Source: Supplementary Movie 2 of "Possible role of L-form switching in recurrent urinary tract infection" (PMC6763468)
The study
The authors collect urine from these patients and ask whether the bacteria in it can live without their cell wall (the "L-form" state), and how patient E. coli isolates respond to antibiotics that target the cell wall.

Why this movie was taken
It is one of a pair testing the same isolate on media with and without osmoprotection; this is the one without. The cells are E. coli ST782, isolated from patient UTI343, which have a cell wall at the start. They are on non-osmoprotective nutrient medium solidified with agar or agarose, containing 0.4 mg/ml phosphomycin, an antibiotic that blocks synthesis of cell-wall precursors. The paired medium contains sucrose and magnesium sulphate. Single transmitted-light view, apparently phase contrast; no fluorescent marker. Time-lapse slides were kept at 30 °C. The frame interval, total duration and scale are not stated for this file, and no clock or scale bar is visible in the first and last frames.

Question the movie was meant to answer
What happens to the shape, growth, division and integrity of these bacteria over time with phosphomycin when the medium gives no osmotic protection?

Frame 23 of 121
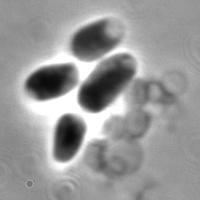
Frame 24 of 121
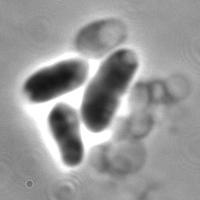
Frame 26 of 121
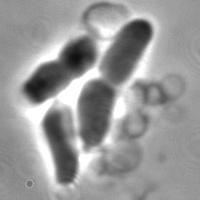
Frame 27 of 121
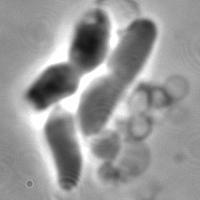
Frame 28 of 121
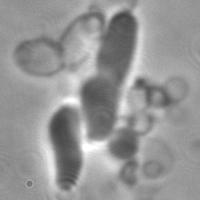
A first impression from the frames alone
Polar pale compartments keep a round boundary after the cytoplasm has drained, more like enclosed vacuoles than open periplasmic gaps. Seen: in the uppermost cell the pale compartment is round at frame 23 and still has a distinct round edge at frame 24, when the rest of the cell is pale grey; by frame 25 it is no longer distinct. In the third lineage a pale pocket at frame 27 is followed at frame 28 by a rounded outline at the same pole of the empty ghost. Established: simple inner-membrane retraction needs water to leave the cytoplasm or extra outer envelope, and this medium has no added sucrose. Inference: at least some compartments may be membrane-bound vacuoles, or excess inner membrane folded inward, formed as the wall fails.

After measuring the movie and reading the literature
Pale edge pockets in dying drug-treated bacteria
In all four of the last surviving cells of one small bacterial family under a wall-blocking antibiotic, a pale pocket appeared at the cell's edge just before the cell emptied, and it looks more like the inner membrane pulling away from the outer envelope than a sealed bubble, although nothing in the movie marks the membranes.

No marker labels a membrane in this movie, so the compartment's identity is untested. The one image test that might have shown a sealed vacuole, a separate boundary on the pole side, was inconclusive.

The pockets themselves are real. The last four cells of this single clone each develop a pale space at their edge shortly before emptying, three at a pole and one along the side; none was seen in the four bodies that failed earlier, at about one frame per five minutes. The specific claim, a round outline that outlasts the cytoplasm, holds for two of the four: the top cell at frame 24 and the third lineage at frame 28, whose loop lasts to about frame 33. In the other two the pocket closes or shrinks while the cell is still grey.

The vacuole reading does not follow. With dark cytoplasm still present, the top and second-lineage pockets have a sharp edge only on the cytoplasm side, over 51-61% of directions. When an edge appears all round at frame 24, its poleward part resembles the outline of the same cell once empty. A bowed-in inner membrane plus the envelope would look like a closed circle in either case. Measurements against me: third-lineage rays are 82% and 94% closed, and its compact loop persists.

Movie 7 offers a useful comparison. Two bodies there show pale lenses between the dark body and a smooth outer outline, and later round vacuoles inside the dark material. The present pockets sit at the rim, like the lenses. But the movie also shows that vacuoles can form in another phosphomycin-treated isolate. Pale peripheral spaces occur in three of five other movies; none was seen in the osmoprotected partner, Movie 1.

The nearest paper opened, PMC8055701, shows with compartment markers that pale regions in aminoglycoside- or fluoroquinolone-treated E. coli are enlarged periplasm following membrane damage. So added sucrose is not a general requirement; ampicillin there behaved differently, so phosphomycin is not directly covered. PMC7991099 describes large periplasm in wall-inhibited E. coli in hypertonic medium. The source paper shows one pocket in Fig. 4b without comment and names crescents and internal vesicles in urine samples.

I put periplasmic retraction at about 70% for these four cells, a sealed compartment in at least one at about 20%, and the full novel case, with infolding as its origin, at 13%. What remains new is small: another instance, in one isolate and one field, of a known kind of change.

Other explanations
1) Sealed vacuole or infolded inner-membrane vesicle, about 20%. For: round inner edges, edge all round in 2 of 4 cells (top frame 24, third lineage frame 28), compact loop frames 29-33, vacuoles in Movie 7 and Fig. 2h. Against: none of 4 shows a poleward boundary separable from the envelope, 1 of 4 is lateral, 2 of 4 close within about one frame; the Movie 7 vacuoles appear late in long-lived wall-less bodies.
2) Outer-membrane bleb or bulge over or under the pole, about 7%. For: one focal plane, failing wall. Against: pockets lie inside the cell outline at frames 23-25.
3) Optical effect (neighbour halo, tilt, focus), about 3%. Against: the top-cell pole touches no neighbour at frame 23 and the pocket keeps its contrast at frame 24. Halo may contribute to the third-lineage ghost at frame 28.

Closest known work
Nearest: PMC8055701 (passages read). Same: phase-light regions before lysis in E. coli, shown with markers to be enlarged periplasm. Differs: aminoglycosides and fluoroquinolones; ampicillin gave bulging and lysis. Left as new: only that similar-looking pockets occur in 4 cells of one phosphomycin-treated patient isolate, without proof of compartment.
PMC7991099 (passages read): wall-inhibited E. coli with vast periplasm, larger in low magnesium, then lysis; hypertonic medium.
PMC7264237 (passages read): Gram-negative spheroplasts with large periplasm and vacuoles; other species, long enlargement.
PMC8386018 (passages read): polar plasmolysis in E. coli mlaE nlpI mutants; no drug.
PMC8372035 (passages read): beta-lactam bulging and lysis; passages read do not describe polar pockets.
PMC9603335 (passages read): intracellular vesicles in meropenem L-forms after more than 16 h.
PMC6763468: source paper, names both kinds of structure elsewhere.

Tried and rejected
Poleward-boundary test: inconclusive, because at frame 24 the rim resembles the ghost's envelope. Circle fits are good only for frames 23-25 partial arcs (rms 2-9%); the all-round cases fit poorly (25% and 37%), which weakens 'round boundary' as well as any shape argument of mine. Thresholded area and integrated darkness merged neighbouring cells and were discarded. Lobe length used hand-picked start points and is only indicative. Searches found no direct description of polar pockets under phosphomycin; this is a limited search and the budget ran out. My first submission had not inspected Movie 7; doing so added an argument for each side.

